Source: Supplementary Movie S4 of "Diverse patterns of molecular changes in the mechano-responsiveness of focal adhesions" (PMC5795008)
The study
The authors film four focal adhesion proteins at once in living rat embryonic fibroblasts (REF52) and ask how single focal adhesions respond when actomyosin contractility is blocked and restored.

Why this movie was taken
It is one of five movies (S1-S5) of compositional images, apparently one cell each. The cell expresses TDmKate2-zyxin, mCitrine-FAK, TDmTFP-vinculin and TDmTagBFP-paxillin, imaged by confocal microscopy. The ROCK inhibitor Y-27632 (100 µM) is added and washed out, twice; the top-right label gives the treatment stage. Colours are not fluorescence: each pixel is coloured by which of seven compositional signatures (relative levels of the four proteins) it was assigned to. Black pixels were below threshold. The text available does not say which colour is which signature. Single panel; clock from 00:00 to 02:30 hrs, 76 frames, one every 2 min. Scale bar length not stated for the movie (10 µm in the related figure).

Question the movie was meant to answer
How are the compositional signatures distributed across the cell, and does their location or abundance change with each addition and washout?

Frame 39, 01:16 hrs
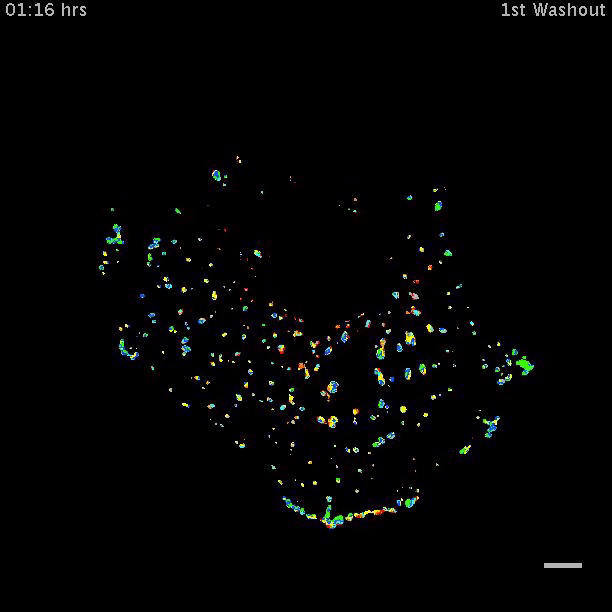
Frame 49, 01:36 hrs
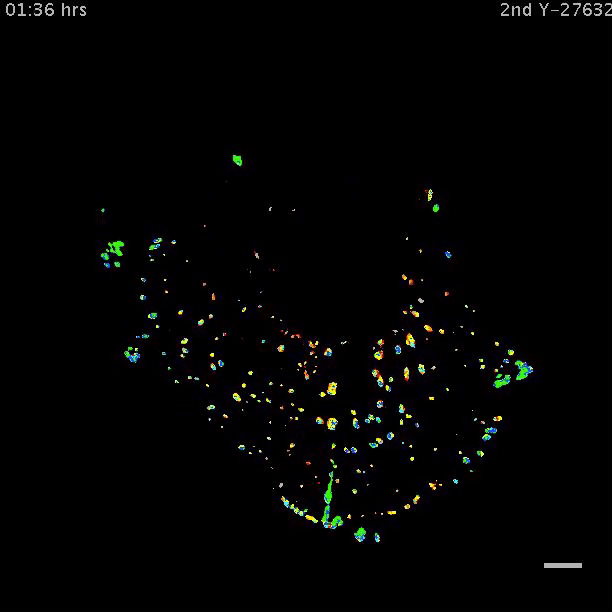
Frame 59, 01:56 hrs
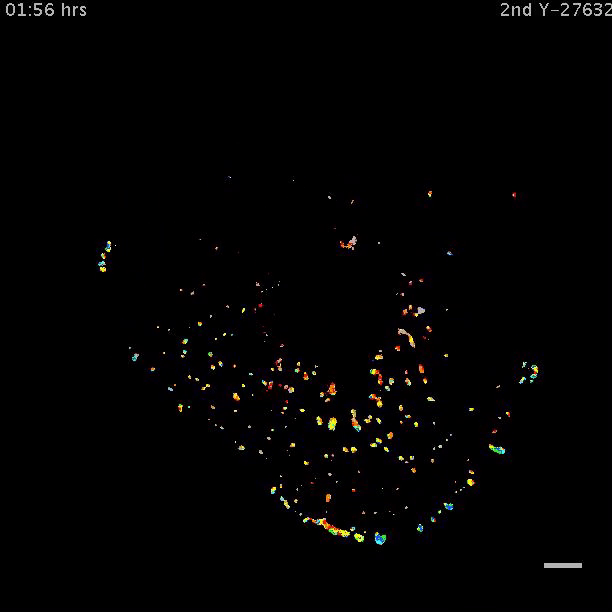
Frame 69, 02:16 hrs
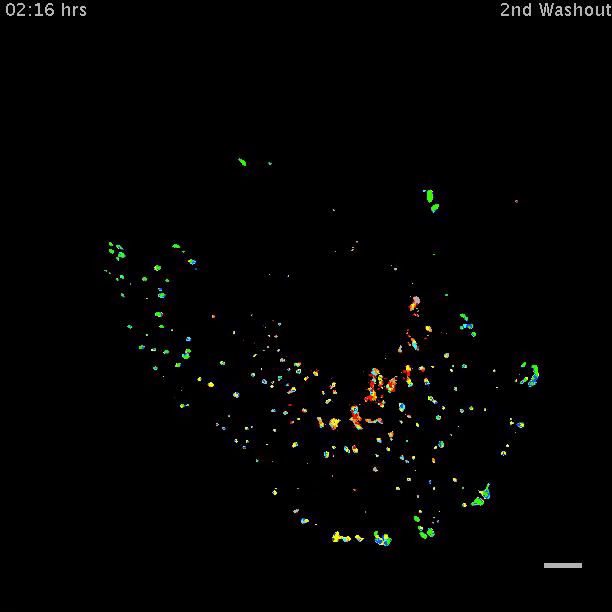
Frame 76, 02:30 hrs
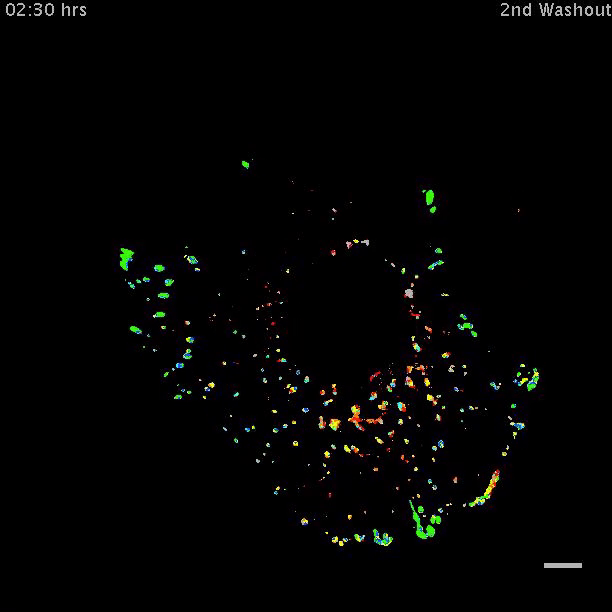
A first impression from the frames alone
A plaque swells under ROCK inhibition, branches along the zone border and splits into a clump that scatters and a cross-shaped remnant. Seen: one plaque enlarges by 02:00-02:04, sends an irregular arm along the zone border by 02:08-02:12, and breaks up by 02:16. One clump compacts at 02:20 then scatters, while a cross-shaped part remains at 02:30. It keeps the inhibitor-associated signatures. Inference: podosome-like assembly, fibrillar adhesion remodelling, an adhesive actin wave, or adhesion stress from the arriving nucleus; it forms where the moving zone meets established plaques. Its onset before washout argues against renewed contraction as the trigger.

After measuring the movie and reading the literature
Low-zyxin signal briefly bridges fixed adhesion plaques
In one cell, a low-zyxin signal briefly joins a growing adhesion plaque to neighbours that were already there, so the apparent branching and splitting is mostly bridging; whether that signal is adhesion or perinuclear protein passing the image threshold cannot be settled from this movie.

The test that would decide the cause, the four raw channels of this cell with z-position, cannot be run. What follows is one event in one cell, on class colours.

The event is visible, but 'one plaque branches and splits' needs correcting. A central plaque grows from 64 px at frame 57 to 162 px at 02:00 and 239 px at 02:04, starting under the inhibitor. By 02:10-02:14 it belongs to a 461-502 px irregular component that breaks by 02:16; a clump then scatters, and a cross-shaped remnant of 198 px persists. Most 'pieces' are plaques already in place before the event. A transient layer, up to 179 px, fills the gaps; its centre moves about 32 px in 12 min and it is redder (signature D, low zyxin) than the resident plaques.

Two readings remain close. In the first, perinuclear protein crosses threshold. Figs 1B and S4 show a pool bright in FAK, vinculin and paxillin around the nucleus. In the one cell shown both ways, the compositional image is blank there, and in S3 pixels end on a straight line with 0.4 px residual in two frames. I infer that the nuclear area was excluded without a stated step, and that low-zyxin material beside it can leak in. Low-zyxin pixels are enriched near the void in 5 of 5 movies, but the paper's central adhesions predict that as well.

In the second, a low-zyxin adhesion truly enlarges and joins its neighbours. Evidence against the leak favours it: a corrected measurement puts the first arm 19-22 px from the void, no nearer than resident plaques, and replaces an earlier faulty one. S4 lacks a straight cut, the void had nearly stopped moving, and the first plaque stays enlarged. I put the leak at about 0.45 and local assembly at 0.30.

A ventral adhesive wave has compatible speed, but there zyxin arrives before paxillin and vinculin. Podosomes, fibrillar remodelling and nuclear stress are untested: there is no actin, matrix or nuclear channel.

The full sequence recurs in 0 of 4 other movies; related clumps are clear in one (S3). All seven main figures and the Fig. S4 page were opened; none shows it. Faster zyxin loss under Y-27632 is known.

Raw channels at 01:52-02:30 with the exclusion outline overlaid would separate a haze joined to the perinuclear ring from a sharp basal structure.

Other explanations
A. True local assembly: a low-zyxin central adhesion enlarges and temporarily joins its neighbours. About 0.30. FOR: begins on one plaque from frame 57, lasting enlargement (198 px at the end), first arm not at the void edge, colours the paper assigns to central adhesions. AGAINST: bridges last only about 10-15 min and neighbours keep their places.
B. Ventral adhesive actin wave. About 0.12. FOR: transient signal passing over fixed plaques; about 0.7 um/min against 1.61 +/- 1.06 um/min for ventral F-actin waves in U2OS; infrequent in mouse fibroblasts. AGAINST: there zyxin arrives before paxillin and vinculin, though it also leaves earlier. No actin, Arp2/3 or integrin channel: untested.
C. Podosome or invadosome-like cluster. About 0.06. FOR: irregular, low zyxin. AGAINST: no core, ring or rosette resolved. No actin, cortactin, Tks5 or degradation data: untested.
D. Adhesion stress from an arriving nucleus, or fibrillar remodelling. About 0.07. FOR: the void shifted toward this side before or at onset. AGAINST: it had nearly stopped during the arm. No nuclear, force or tensin channel: untested.
Focus change, vesicles and expression aggregates belong with the leading explanation and are not separable from it. Renewed contraction does not trigger the first growth (before washout), but could affect the later break-up.

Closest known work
Nearest opened: PMC3206032 (passages), adhesive F-actin waves with zyxin, VASP, paxillin, vinculin, talin and integrin in U2OS, B16 and MEFs. Same: a transient ventral front at comparable speed. Differs: early zyxin, no ROCK inhibition in what I read. Left as possibly new, if biological: a transient low-zyxin bridge between fixed plaques across a ROCK inhibition and washout, one event.
PMC5795008 (source, opened): gives the low-zyxin central signature and the perinuclear pool, not this event.
PMC3767655 (opened, passages): Y-27632 removes zyxin and VASP faster than paxillin, then FAK and vinculin; explains low-zyxin colours, nothing seen on plaque swelling or branching.
PMC6639384 (search abstract only): protein dynamics depend on adhesion location.
Five searches returned results; two more were refused, so absence in print is weakly tested.

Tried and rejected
Single-frame noise or compression: rejected, continuous over more than 15 frames. One plaque physically splitting into the main pieces: rejected, plaques were already there. My own claim that the layer hugs the zone at 3-6 px: withdrawn, the zone mask was wrong; corrected test went against it for frames 64-67. Mask-cut edge in S4: not demonstrated. Low-zyxin enrichment near the void: 5 of 5 movies, but does not separate artefact from central adhesions. The higher pixel density beside the void is not used, because the void is defined by neighbouring pixels. Confinement to the second round: small red border material also appears in the first round (frames 24-26), without a comparable arm. Size or shape as a specific marker: fails, other large irregular components occur in S4, S1 and S3.

